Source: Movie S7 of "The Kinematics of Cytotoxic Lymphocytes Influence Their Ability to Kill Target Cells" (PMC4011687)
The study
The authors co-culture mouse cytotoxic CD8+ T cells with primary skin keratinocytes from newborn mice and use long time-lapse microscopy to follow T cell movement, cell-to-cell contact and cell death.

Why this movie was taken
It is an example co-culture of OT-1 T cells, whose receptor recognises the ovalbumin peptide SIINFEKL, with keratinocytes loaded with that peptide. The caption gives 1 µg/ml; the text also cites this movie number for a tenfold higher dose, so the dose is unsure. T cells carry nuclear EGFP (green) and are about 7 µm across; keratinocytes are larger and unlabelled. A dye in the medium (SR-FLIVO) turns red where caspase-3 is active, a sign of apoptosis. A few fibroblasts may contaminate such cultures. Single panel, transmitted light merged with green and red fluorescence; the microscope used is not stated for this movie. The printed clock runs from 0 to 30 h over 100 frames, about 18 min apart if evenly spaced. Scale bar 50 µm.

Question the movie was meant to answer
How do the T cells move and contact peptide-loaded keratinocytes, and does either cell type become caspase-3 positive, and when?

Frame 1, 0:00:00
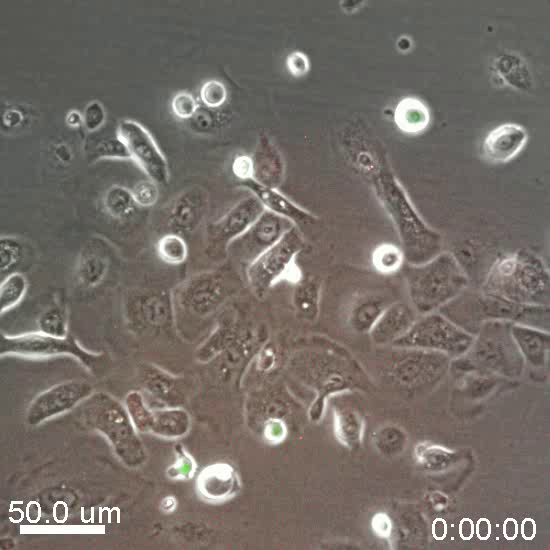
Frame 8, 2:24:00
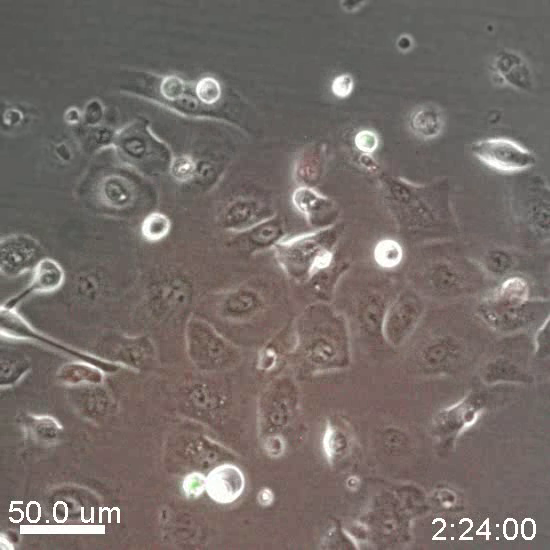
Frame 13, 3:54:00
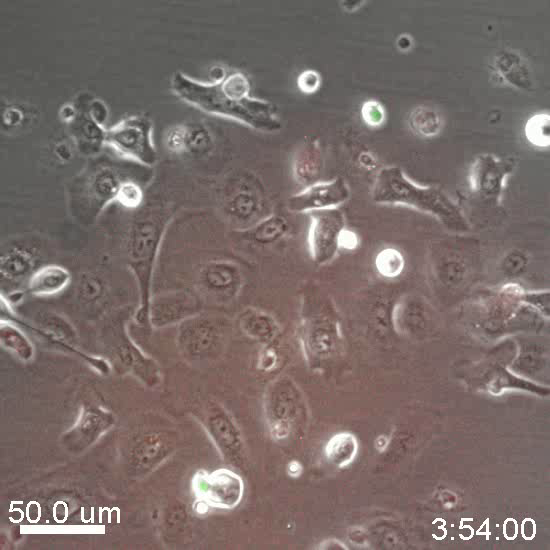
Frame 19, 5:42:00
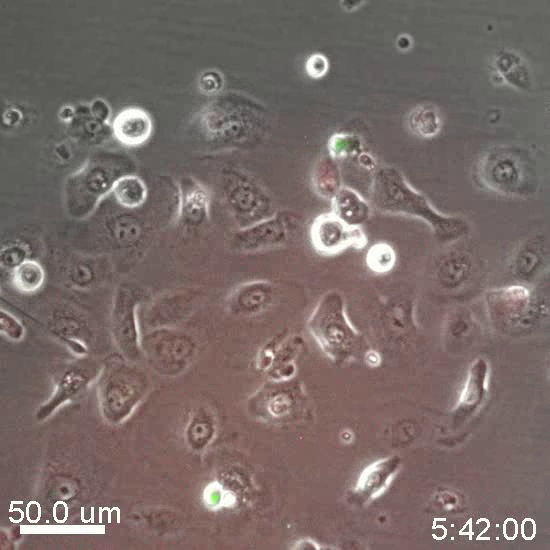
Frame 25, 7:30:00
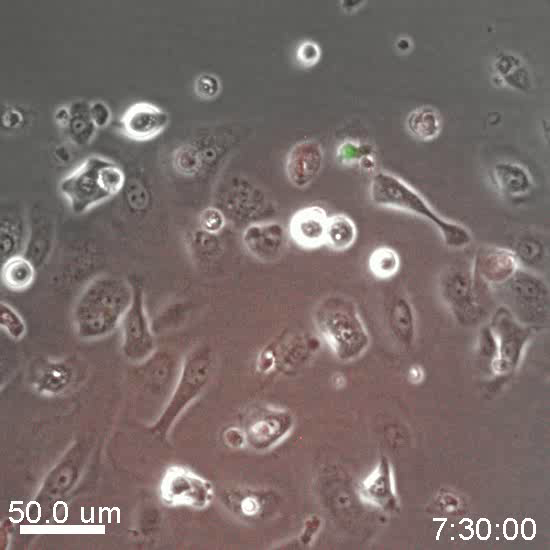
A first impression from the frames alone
An unlabelled body of about T cell size rides one keratinocyte group for about 15 h, shifts around its surface, turns red, then the large neighbour turns red. Seen: a small bright body without visible EGFP touches this keratinocyte group in the first frames and in the sampled frames that follow. Its position on the rounded host shifts: at the side around 5-6 h, on top around 7-10 h, back to the side by 11 h, and below by 13:12, when it is clearly red. The large neighbour loses its rim and turns red around 15:18. Known: in later work cited in the notes, killing in similar cultures followed attachment of about 13 h on average. Also seen: the fourth T cell shows no obvious EGFP in the first frame but is clearly green by 0:18-0:36, so absence of EGFP in a phase-bright body does not exclude a T cell. Inference: this could be the longest T cell contact in the movie and the only one followed by target death. The host rotating under a bleb or debris would look similar.

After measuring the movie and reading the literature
Unidentified small body rides a dying skin cell
One small bright body, with no T cell marker detected, stays on one skin cell for about 15 hours and turns caspase-3 positive about two hours before that cell visibly does, but this single event shows neither that the body is a T cell nor that it caused the death.

The tests that would settle this, a lineage or membrane label on the body and a count of deaths with and without such bodies, cannot be run on merged movies. What can be seen is one event.

A small bright body sits on the edge of one keratinocyte from the first frame and can be followed almost every frame until both are red. It is hidden once, at frame 22. Between frames 19 and 26 it and a touching neighbour turn in opposite directions about the host, so it is not carried rigidly with that group; rotation of the host alone cannot be excluded. The last move, frames 43-44, is mostly the group rotating. The body turns red at 13:12 and the host's visible centre at 15:18, when its rim collapses. Most of the host is saturated before then, so the two-hour lead is a measured order, not a proven one.

Whether the body is a T cell cannot be told. It shows no green above unlabelled bright cells in 48 of 48 frames, against 36 of 37 positive frames for one T cell. But the body is at least half unsaturated in only 25 of those 48 frames, and the T cell's single miss came when it was about half unsaturated. Ten frames before reddening are clearly unsaturated and still not green. An EGFP-positive T cell is thus unlikely; one that had lost its EGFP is possible. A neck at frame 19 and the disappearance at frame 22 leave a lobe of the host possible too.

Nor is cause shown. In the T-cell-free movie S4, one red body stays in clear contact with a large cell for about 11 h, and that cell's red signal stays at or below 8.9 in 38 of 38 frames while the body reads 31-57. That body was red from the start, unlike this one, so the match is imperfect. In the main movie one small granular body rides another cell and leaves it without reddening, and two other cells redden with no bright body on them, by frames 31 and 56, though other cells or bodies were close by.

In S1 one green T cell stays attached for hours, loses EGFP near 21 h, and its target blebs and later reddens. The source paper states this pattern, citing S1, S5 and S7. The nearest later paper gives 13.3 h of attachment for E7 targets. What remains is a caution: T cells are found by EGFP and dead ones by red and size, so a body like this would be missed while pale and could be counted as a dead T cell once red.

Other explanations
1) A CTL whose EGFP is lost, silenced or hidden (about 30%, raised after the saturation check). For: T cell size, 15 h contact, order as in S1 (EGFP lost about 21:15, blebbing, later red target), body saturated in half its frames, T cell 4 loses all EGFP within one frame. Against: no green in the 10 best unsaturated frames; nuclear EGFP is ubiquitous in the donors and sorting used EGFP and CD8 in the experiments of Figs 4A and 6A, not stated for S7; T cell 4 became a dull remnant after losing green.
2) A bleb or lobe of the host (about 25%). For: neck at frame 19, gone at 22, a rim at 25, lobed at 30-37, outline continuous with host edge in frames 1-6. Against: discrete and round in many frames, about 15 h old, red before the host's visible centre.
3) The body causing the host's death: 1 event, no statistical test possible; not excluded.
4) Broken track at frame 22 or 43-44: possible, unlikely; no second candidate seen.

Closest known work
PMC4011687 (source, opened): long single T cell attachment followed by death of both cells; nearest. Same: long contact, small partner lost first in S1, then target. Differs: its attached cells are EGFP-positive; here no EGFP is detected.
PMC5814191 (opened, passages): same assay; killing of E7 keratinocytes after 13.3 h mean attachment with perforin and 18.4 h without. Differs: E7 targets, labelled effectors; the 13 h figure is not for non-transgenic cells.
PMC5520949 and PMC8410835: titles and abstract openings only.
Left as new: only one unidentified EGFP-negative example, not a new process.

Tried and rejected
Automatic tracking of T cell 4 failed after frame 6; its later values there, including diameters of 1-3 µm, were discarded and it was re-tracked. The isolated-cell green control in a check sat on empty background at first and was dropped; the host ring replaced it. Pink at frames 28-31 and 37-39 (up to +4) was rejected as within noise. My first claim that saturation could hide EGFP for only one frame was too strong and is withdrawn. My first figure of 16 h attachment in S4 is cut to about 11 h of clear contact: centre distance is 23-27 µm in frames 58-76, 12-20 µm in most frames 84-114, and 18-26 µm in 116-132, where the body sits on the tip of an elongated cell (S4 host centre interpolated by eye).

